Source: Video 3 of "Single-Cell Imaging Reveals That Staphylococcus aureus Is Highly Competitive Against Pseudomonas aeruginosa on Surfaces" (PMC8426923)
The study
The authors use single-cell time-lapse microscopy and automated image analysis to study how Pseudomonas aeruginosa PAO1 and three Staphylococcus aureus strains (Cowan I, 6850, JE2) affect each other during microcolony growth on a surface.

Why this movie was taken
It is the representative mixed culture of P. aeruginosa with S. aureus strain 6850, a methicillin-sensitive osteomyelitis isolate; companion movies show P. aeruginosa alone and with the other two strains. Cells were mixed 1:1 and placed at low density on a pad of TSB + 1% agarose at 37 °C. The frames shown are greyscale phase contrast, one panel. P. aeruginosa carries constitutive GFP and S. aureus is untagged, but no fluorescence is visible in these frames; from general knowledge, P. aeruginosa cells are rods and S. aureus cells are cocci. The methods give one image every 10 min for six hours; the file has 35 frames and no printed clock. Images were drift-corrected and cropped. Scale bar length not stated.

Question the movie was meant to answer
How do microcolonies of the two species grow when they share a surface, and what, if anything, happens when they meet?

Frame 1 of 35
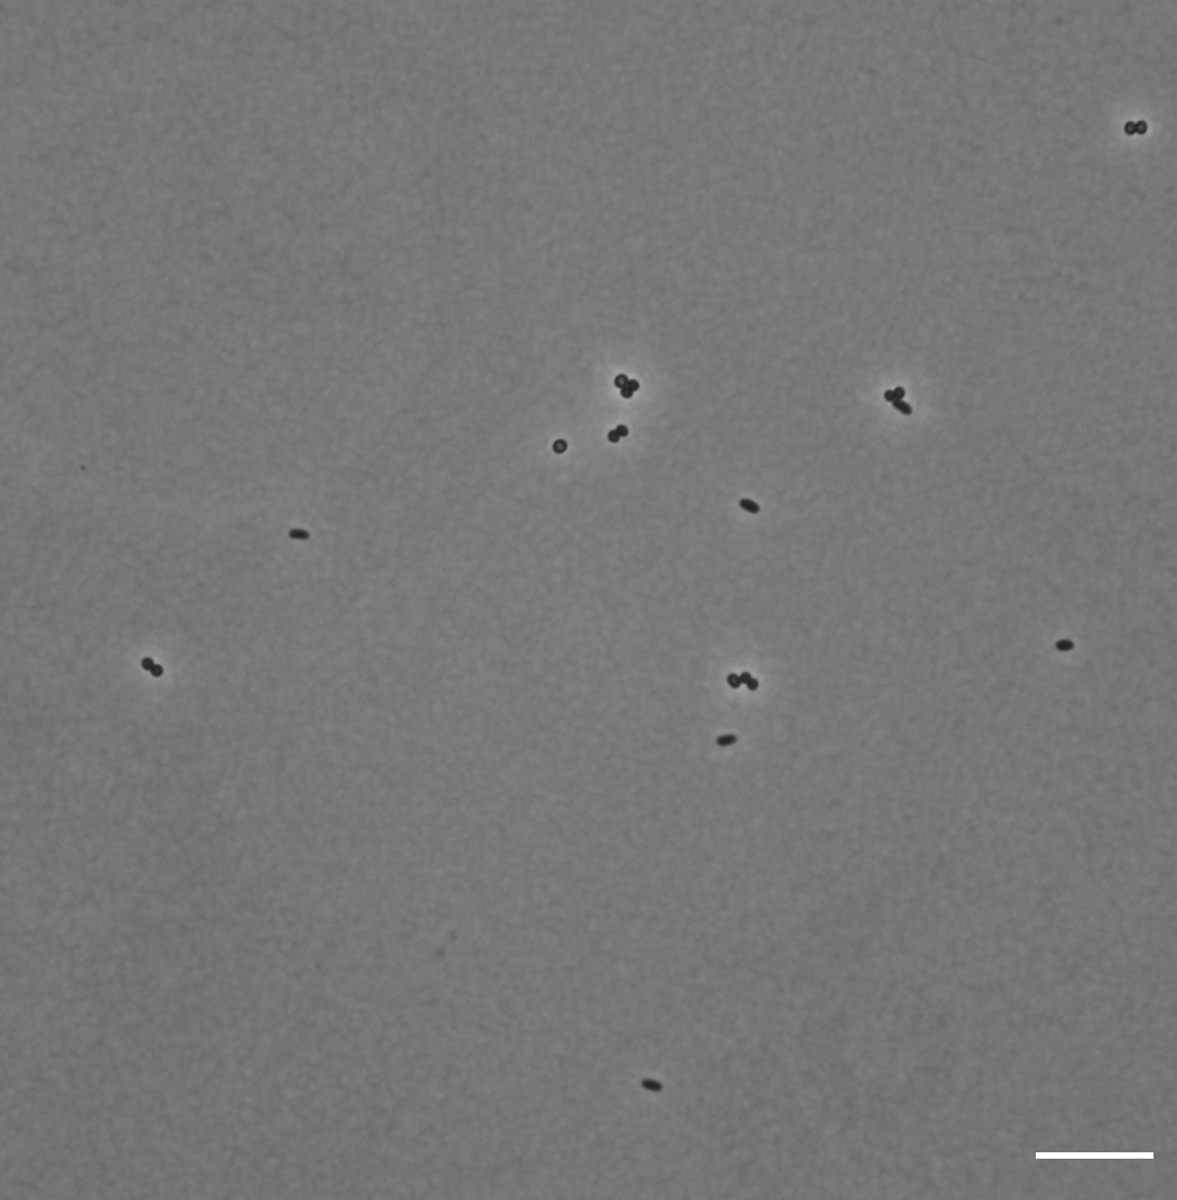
Two unrelated bacteria have been seeded as founders on a nutrient agarose pad, and each will try to turn one or a few cells into a microcolony. *P. aeruginosa*, recognisable as short single rods, elongates and splits across its middle. On surfaces it can also pull itself along with type IV pili, and it is known to secrete quinolones such as HQNO, siderophores and the staphylolytic protease LasA, many of them under quorum control and so expected mainly at higher density. *S. aureus*, the round cells, divides in successive perpendicular planes, and its daughters tend to stay attached, which is why nearly all the cocci here sit as pairs or triplets. Strain 6850 could in turn resist or slow its neighbour through its own growth and toxins.

The experiment asks whether either species grows differently beside the other, and whether contact brings mixing, pushing, invasion or killing.

For now there are about six rods and seven coccal groups, mostly many cell lengths apart, so nutrients are probably not yet limiting and secreted products still dilute. One rod already touches a coccal pair, another lies about two rod lengths from a triplet, and other founders are isolated, giving built-in comparisons of contact and distance. All cells look intact; a single frame cannot show who is growing.

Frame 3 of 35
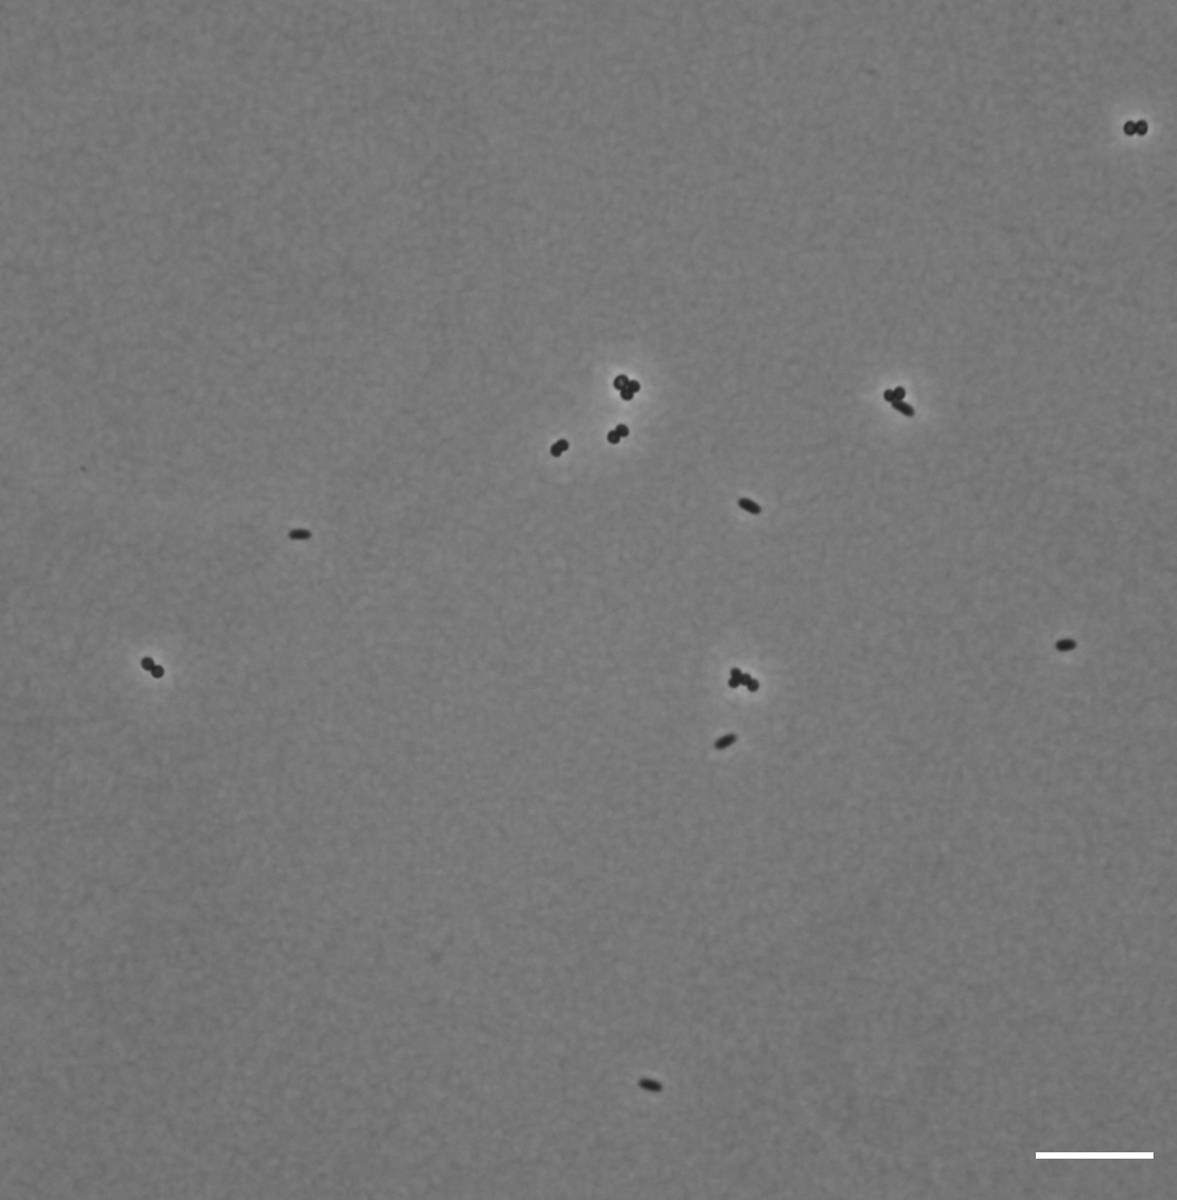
Both species are leaving lag and starting to grow, but the first separations belong to *S. aureus*. In the coccal triplet near a rod, the end cell, already slightly oval, becomes two cells side by side within the first 10 min, making a group of four. The lone coccus becomes a pair in the next interval. Such abrupt changes fit what is known from other work: *S. aureus* builds its septum inside a nearly round cell, then the outer wall splits within milliseconds and the daughters hinge apart while still joined [PMC4999543]. The lone cell's pale centre leaves another option, an upright pair tipping over.

*P. aeruginosa* is adding length without dividing; the isolated rods gain roughly 15 to 20% in area over 20 min, and the one nearest the four cocci has pivoted in place. No rod has travelled. The rod touching a coccal pair stays there, and both partners look intact, so contact has caused no visible lysis.

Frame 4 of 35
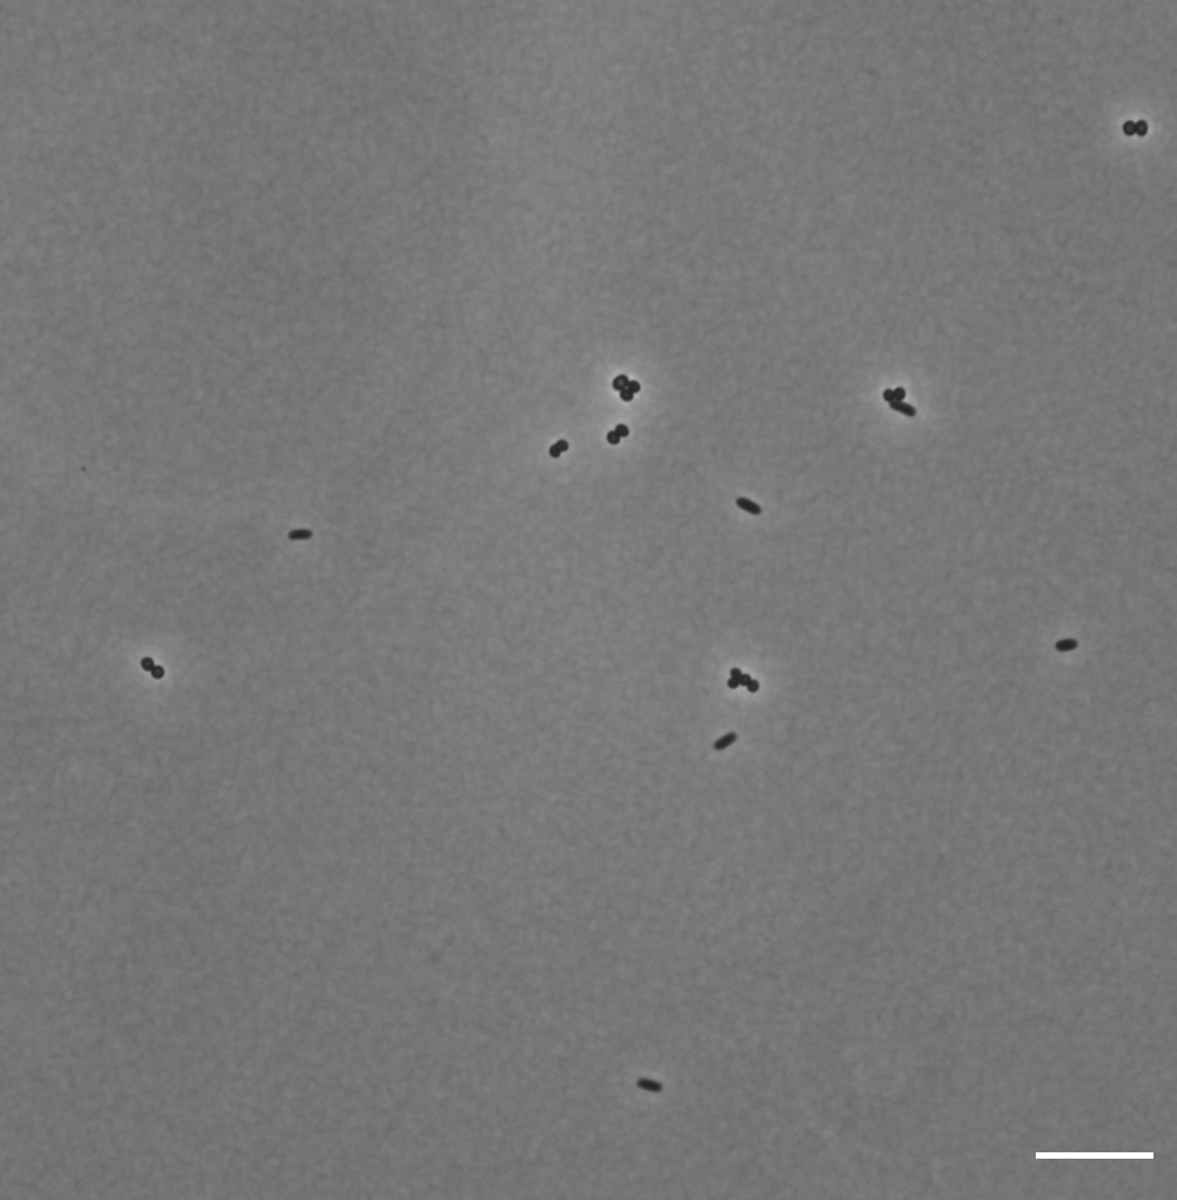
Both species are enlarging, but no cell divides in this interval, so the founders still look like cells coming out of lag rather than cycling at full speed. *P. aeruginosa* keeps inserting wall along its sides: the isolated rods each gain about a tenth in area in 10 min, continuing a steady rise, and none shows a clear constriction or travels.

In *S. aureus*, the large pale-centred cell of the triplet in the cluster of three coccal groups has become slightly oval. It is probably swelling towards septation, or it is a pair stacked upright and starting to tip. The other groups keep their cell numbers, including the four made by the earlier separation.

The rod and cocci already in contact remain dark and intact, without obvious displacement. That argues against rapid contact lysis but cannot exclude slowed growth, because distant founders have not divided in this interval either.

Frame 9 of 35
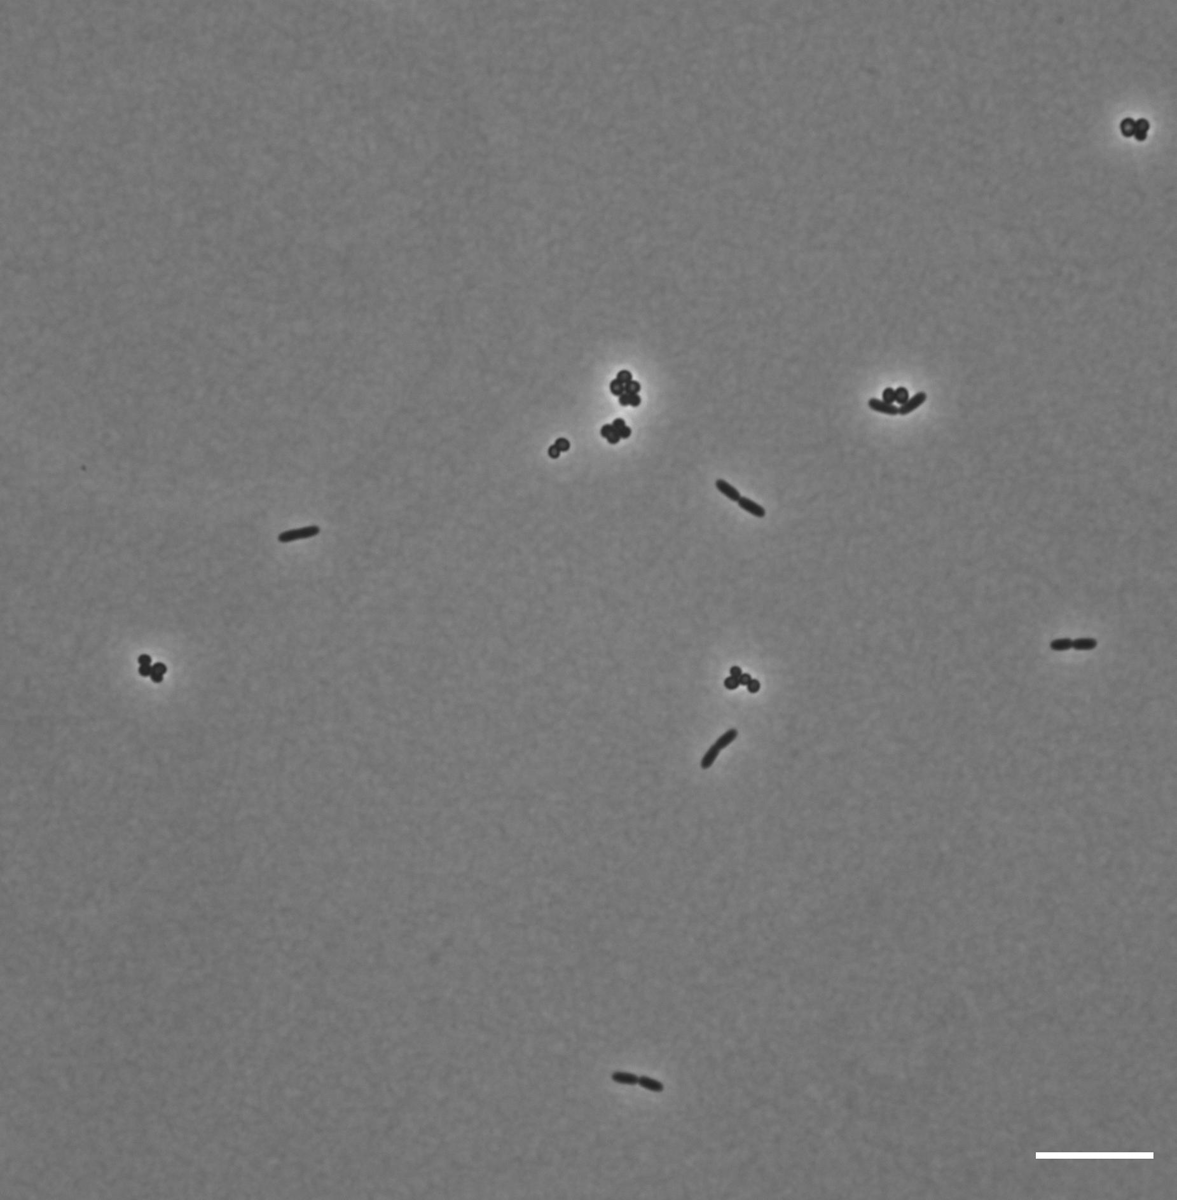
Both species have now entered active division. *P. aeruginosa* roughly doubles in length over these five frames, about 50 min, and most founders pinch at mid-cell, so they have finished or nearly finished their first division. The founder lying between the lone rods and the leftmost coccal pair lags, longer but with no clear constriction.

The rod touching cocci grows about as well as isolated ones. It first swings to lie along the coccal pair, then divides, and its daughters fold at the septum to cradle it. Adhesion or capillary force under the agarose could hold them there; directed motility is not needed.

*S. aureus* divides unevenly. The large cell in the triplet resolves into two, making four then about six; a neighbouring pair and the leftmost pair become four, the farthest pair three. The contacted pair swells but stays two. Contact might be slowing it, but the four-cell group and the pair from the lone coccus also stall without contact, perhaps because they separated recently. No cell lyses.

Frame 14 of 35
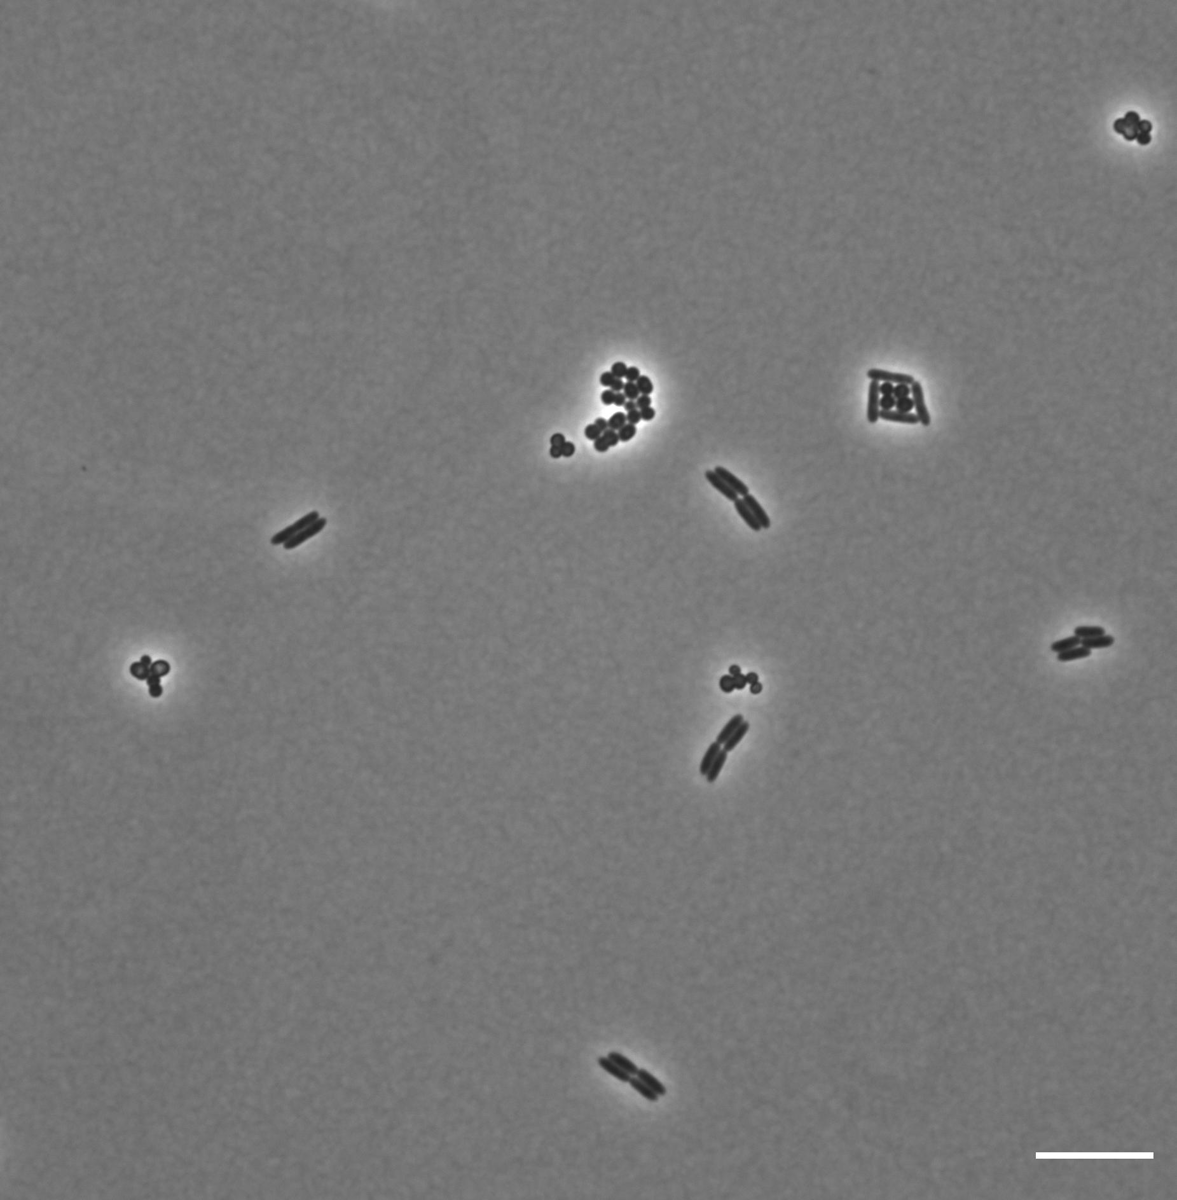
*P. aeruginosa* completes a second round of division in most microcolonies, and its daughters pack side by side instead of staying in a chain. In the colony below the four cocci, the two daughters hinge at the old septum, close like a V and lie parallel as each divides. Uneven adhesion along the cell, known to drive such rearrangements in this species [PMC5856753], and capillary force under the agarose probably draw them together as wall growth pushes; type IV pili could help, but no rod roams. The late founder pinches by about 90 min, and by 120 min its two long daughters lie side by side.

Around the contacted cocci, the rods swing up the flank and over the top, then divide into a four-sided frame. The enclosed *S. aureus* nevertheless goes from two to about four intact cells, weakening the idea that contact halts its division.

Elsewhere *S. aureus* is very uneven. Two neighbouring groups expand until they merge into about twenty cells, while the group near the folding rods gains at most one. Some cocci enlarge without splitting, in that group and in the isolated leftmost one, where a cell reaches about one and a half times the founders' width, so growth and division are partly uncoupled. Slow recovery from lag could explain that; a diffusible inhibitor is possible, though the enclosed cocci's growth argues against a simple proximity effect.

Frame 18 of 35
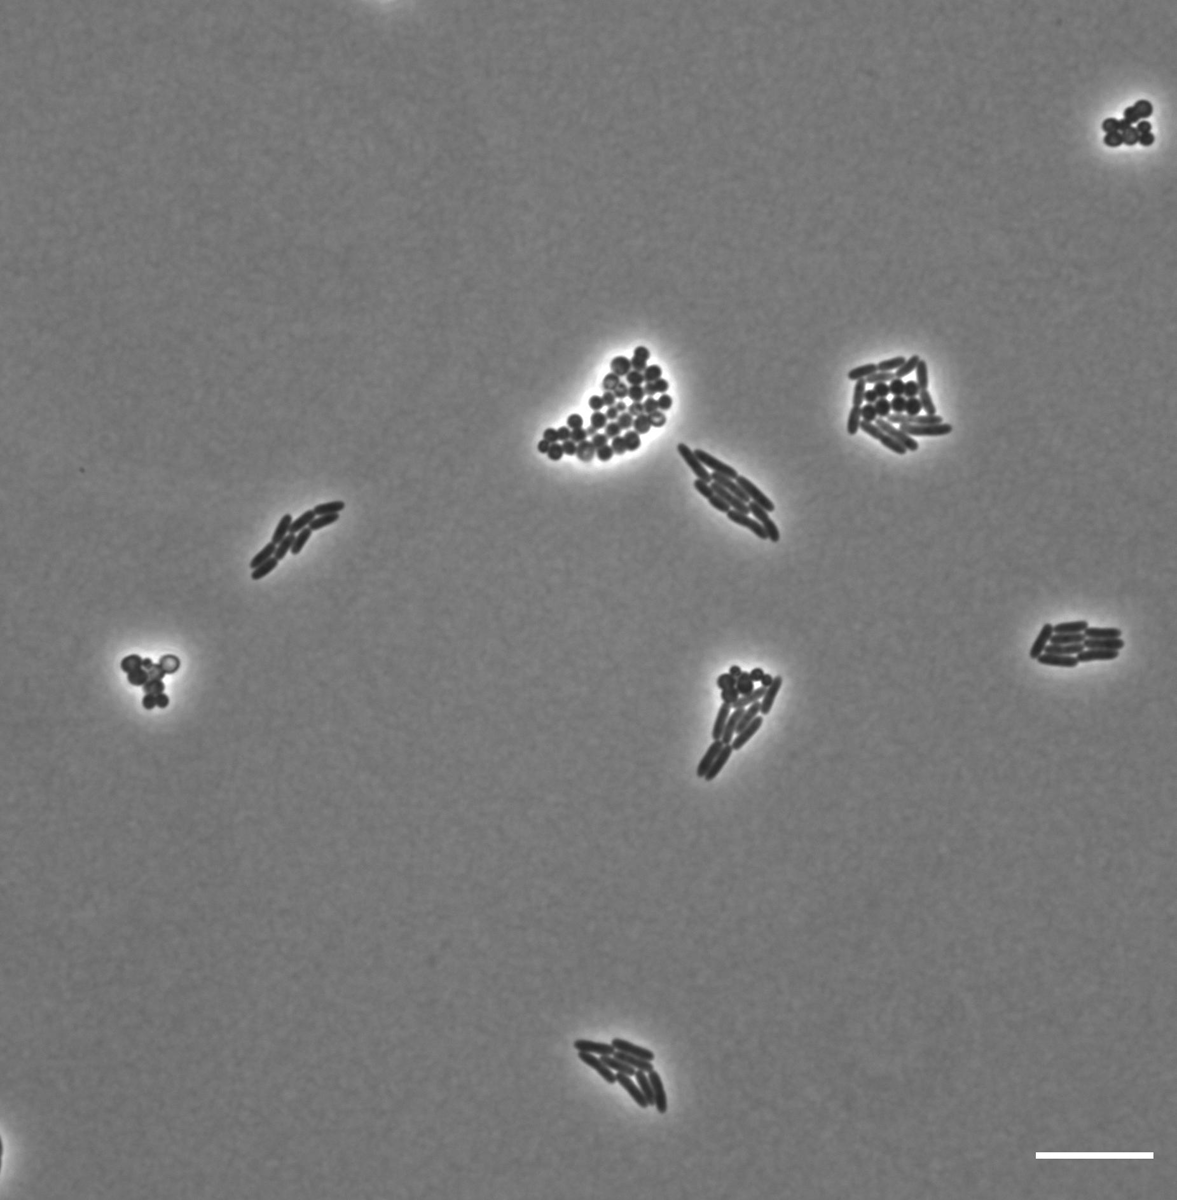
*P. aeruginosa* growth now brings a second colony into contact with *S. aureus*. The rods below the previously stalled cocci elongate and realign within the first 10 min until their leading end touches them. They divide into about eight cells, splaying against the clump while one rod slips up its flank. Growth pressure and cell-cell adhesion can explain this; no rod travels alone. The cocci then rise from about five to seven or eight, several of them swollen, so that stall was temporary and contact did not prolong it, which weakens the inhibitor idea.

The enclosed *S. aureus* also doubles, to about eight dark, intact cells, while the surrounding rods divide and their frame opens at the corners, apparently pushed outward from inside. The isolated leftmost and farthest groups gain no more, so contact carries no visible cost yet. The largest coccal colony absorbs its small neighbour, reaching about forty cells, and a growing rod colony nearly touches it.

Some cocci turn pale. In the isolated leftmost group the pale one is also swollen, to about 1.7 times the founders' width, so it is probably an enlarged cell or upright pair that has failed to split; nothing yet shows that it has burst, and no rod is near it.

